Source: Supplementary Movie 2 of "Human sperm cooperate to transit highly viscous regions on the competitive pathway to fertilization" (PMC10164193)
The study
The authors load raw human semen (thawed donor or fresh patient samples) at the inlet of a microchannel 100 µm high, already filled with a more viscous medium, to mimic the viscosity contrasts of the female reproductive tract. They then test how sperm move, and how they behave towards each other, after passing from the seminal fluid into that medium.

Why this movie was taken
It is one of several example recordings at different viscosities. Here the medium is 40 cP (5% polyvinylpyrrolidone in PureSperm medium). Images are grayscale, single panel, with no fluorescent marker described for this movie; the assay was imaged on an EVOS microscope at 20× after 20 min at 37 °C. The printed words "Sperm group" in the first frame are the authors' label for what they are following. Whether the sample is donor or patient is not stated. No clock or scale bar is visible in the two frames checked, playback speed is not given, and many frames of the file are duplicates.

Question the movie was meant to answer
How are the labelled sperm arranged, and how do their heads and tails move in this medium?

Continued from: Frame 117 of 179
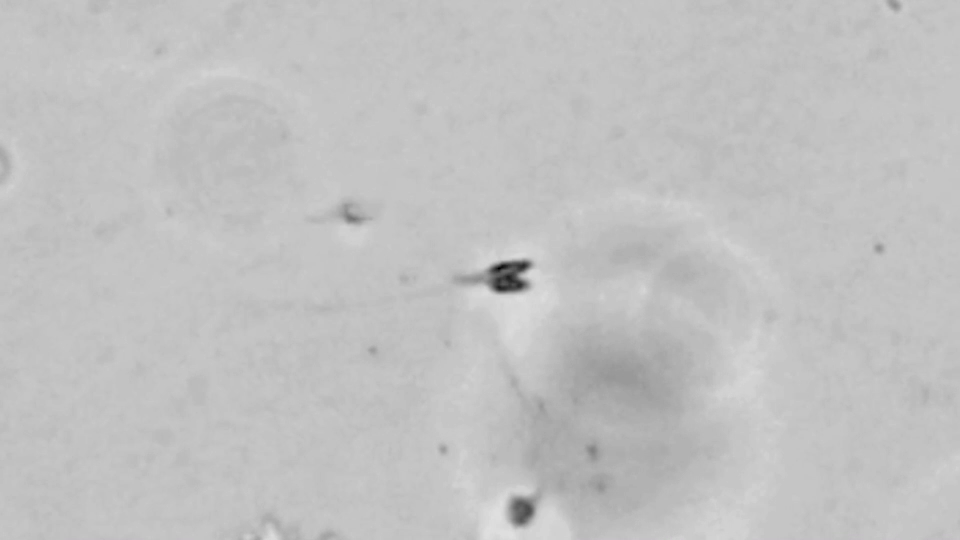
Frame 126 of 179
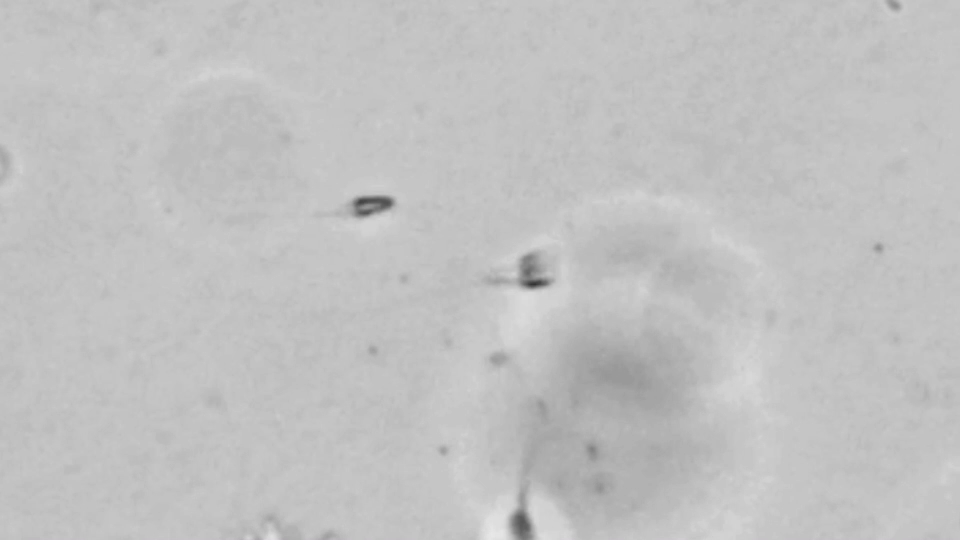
The paired sperm seem to be rolling as a unit. Over three fairly even steps they gain a little over half a head length; the lower head stays dark while the upper pales and blurs, as if lifted out of focus. Near the necks, two roughly parallel tail lines now appear, the upper fainter: the best evidence yet for two midpieces, though the flagella farther back remain unresolved. The heads no longer change together, so my claim of matched rolling was too strong; tilting of a joined pair and rolling of one head would both fit.

The single sperm's pale crescent opens into a faint ring, then returns as a slender, dark-rimmed head, confirming a focus or orientation change. Its neck gains only about a quarter of a head length, half the pair's advance; much of the apparent jump of its head is the front coming back into view.

The edge sperm's proximal flagellum swings into line with its narrowing head as it advances. A dark spot at its flagellum's far end may be the tip bending through focus, or a particle.

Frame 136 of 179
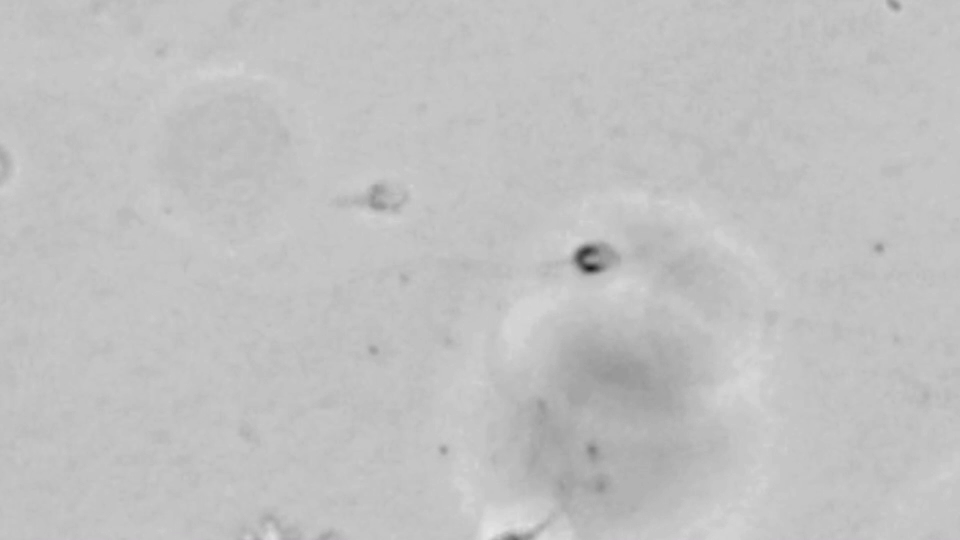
The paired sperm probably roll by roughly a quarter turn as a joined unit. The lower head's dark bar gives way to a single open ring and then a compact crescent, as expected if one head moves over the other along the viewing axis; a change in depth could contribute. The heads never split apart. The pair gains about 1.3 head lengths in four steps. The first three are equal and the last is about twice as long; the single sperm's step also grows then, so a longer time gap is likelier than a burst of thrust. The pair crosses the rounded body's margin without slowing, so it probably passes at another depth. A long, faint tail now shows a shallow wave, consistent with a viscosity-damped beat; its flagella remain unresolved.

The single sperm gains only about a third of a head length while its head goes from narrow and dark to a pale oval, another roll.

The edge sperm's head slips out of view, then its proximal flagellum reappears at a sharp new angle, so it is turning again. The dark spot stretches, then vanishes as this cell moves, favouring its flagellar tip over a particle.

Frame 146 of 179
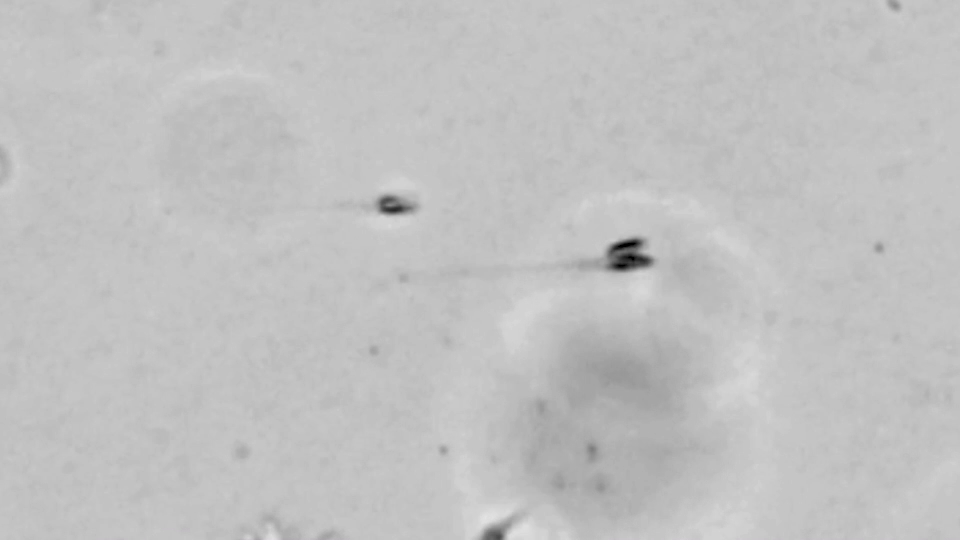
The paired sperm are turning back into a side-by-side view, which supports two joined cells rolling as a unit. The compact crescent lengthens, a pale cleft opens from the front, and two dark, elongated heads reappear, joined near their necks and slightly splayed at the tips. The lower head now reaches slightly farther forward, whereas the upper did before the heads overlapped. A half-turn of a fixed pair would swap them this way, but tilting or slight sliding between the heads could too. Their visible tail sharpens from a faint, shallow wave into one long, nearly straight line, fitting closely bundled flagella with low-amplitude bending, though separate axonemes remain unresolved. The pair gains about three-quarters of a head length.

The single sperm gains only about a quarter. Its head goes from a pale oval to a narrow, dark outline and then partly fades at the front, probably rolling and pitching.

The edge sperm's head partly re-enters view as it advances away from its trailing flagellum, so it remains motile.

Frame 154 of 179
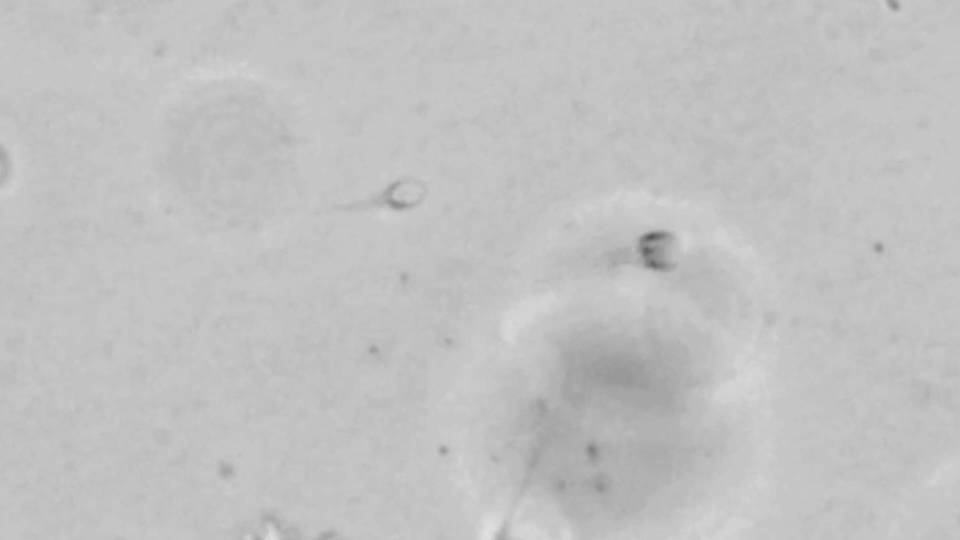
The paired sperm are probably rolling again as a unit, towards a view in which their heads' flat faces overlap. The two dark, splayed heads shorten and gain paler interiors, then merge into a broad, pale cup with dark prongs, much like the crescent seen before the heads first resolved. That recurrence suggests the early broad head was this same pair in another orientation, though depth change could contribute. The heads stay together through a gain of about 0.6 of a head length. Their straight tail line blurs into a faint, wider wedge, fitting flagella beating out of focus or loosening slightly; separate axonemes still cannot be counted.

The single sperm gains only about 0.2 of a head length as its narrow, dark head opens into a pale oval. It changes before the pair pales, so a shared focus shift is unlikely to explain both.

The edge sperm's head leaves view again, while its flagellum straightens and swings to a steeper angle, consistent with another turn and head-first swimming.

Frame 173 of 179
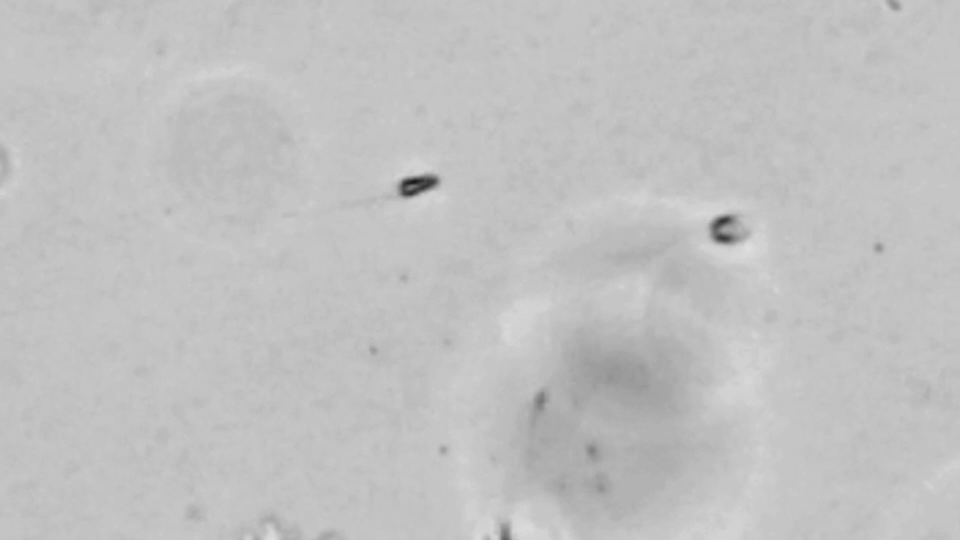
The paired sperm have probably rolled on until one head lies over the other, the same compact view they passed through midway. The broad cup loses its central dark bar, becomes an open crescent, then closes into a small, sharp ring that is open only at the front. Repeated passage through this sequence fits joined cells rotating as a unit, although depth change could contribute. The pair gains about 1.7 head lengths in evenly sized steps without its heads parting, so thrust stays steady while its orientation changes. Its flagella fade to a faint, slightly slanted streak, so bundling cannot be assessed.

The single sperm gains only about a third of a head length. Its head stays a pale, rocking oval on a thin, nearly straight proximal flagellum, then narrows and darkens, probably an edge-on roll.

The edge sperm's flagellum stays long and nearly straight beside the rounded body, swinging slightly, and its far end darkens again, consistent with its tip crossing focus.

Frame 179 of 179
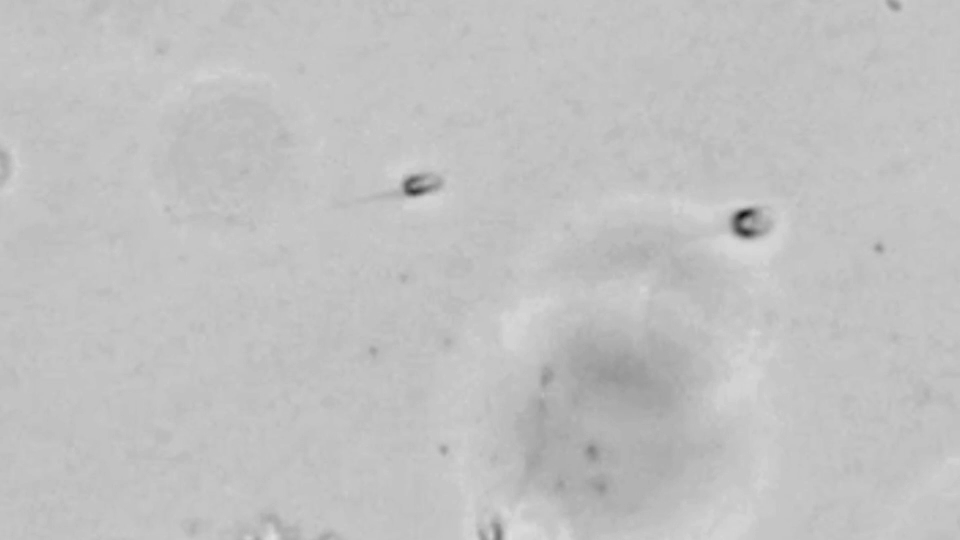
The paired sperm end the movie still swimming as one unit. They gain a little over half a head length in two steps while their sharp crescent thickens and stays open at the front. This is probably the start of another roll out of the overlapped view. The step size matches the preceding stretch, so the pair shows no sign of tiring or of losing thrust. Its flagella show only as a faint line behind the heads, so bundling remains inferred.

The single sperm gains only about a tenth of a head length as its narrow, dark head opens into a paler oval, another probable roll. The pair's lasting lead fits pooled flagellar thrust at 40 cP, but one pair and one slow cell cannot establish that, nor what bonds the heads.

The edge sperm's end at the field boundary shifts sideways and changes from a solid bar to two dark edges, probably its head rolling back into view. The spot I took for its flagellar tip moves, then fades, fitting continued beating through focus.

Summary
Human sperm swim by dynein-driven flagellar bending; in 40 cP medium, drag stops a cell as soon as its beat stops. No clock is visible, so times are frame numbers. The image is held until frame 52. The labelled group then moves as one unit beside a single sperm, overtakes it by frame 68, and ends about 12 head lengths from its start; the single sperm gains about three. The group's steps are even except for two roughly double ones (86–91, 133–136), probably longer time gaps. Its broad head resolves into two aligned heads with a cleft at frames 113–117, closes into a compact profile around 136, reopens by 146 and closes again by 173, probably because a joined pair rolls. The single sperm's head alternates between narrow and oval while its flagellum stays mostly straight, bending mainly toward the tip. A third sperm slips about two-thirds of a head length toward its own tail (53–68), swims forward again, then turns repeatedly; its hooked flagellum at frame 84 becomes a wide arc by 91. A fourth sperm's head leaves the field by about frame 74, its flagellar tip trailing in view for some 30 frames more. The pair remains together at frame 179.

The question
The movie answers most of it. The group is two sperm, as the authors' movie description also states, side by side and pointing the same way, with heads joined or closely held toward the necks; frames 113, 117 and 146 show this best. The heads move forward together without parting and with little side-to-side swing, changing appearance as a rolling pair would (126–179). Two tail lines near the necks appear at 126, but farther back only one faint line shows, so bundled or synchronised flagella are inferred. Where visible, that tail is straight or shallowly waved (136–146). The single sperm rocks and rolls more visibly, with mostly distal bending. The frames do not show what bonds the pair.

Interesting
1. The pair travels about four times as far as its single neighbour. Pooled thrust could explain this, but so could a weak single cell: in the authors' 65 cP movie, a group of three travels only about 1.3 times as far as its neighbour. In bull sperm, pairs were slower than singles in plain medium but faster in the more viscous media (PMC9591104). I am confident of the difference, not the cause. Track many pairs and singles, and compare a cell's speed before and after pairs separate.

2. The two-head view recurs, suggesting a stable link that withstands rolling. Head adhesion is likeliest; bull sperm also bundle by their heads, and albumin reduces it (PMC9591104). One abnormal two-headed sperm is possible from the frames alone. I am moderately confident of rolling, less of adhesion. High-speed three-dimensional imaging with membrane and axoneme labels would count flagella; albumin, enzymes or washing that remove surface proteins would test adhesion.

3. The sperm beside the rounded bodies bends strongly near its midpiece, sends that bend tailward as a wide arc, and turns, while the single sperm mostly bends distally. This could reflect contact, or an asymmetric, calcium-influenced beat. I am confident of the turn, unsure of its trigger. Compare turning near and far from such bodies, with calcium imaging.

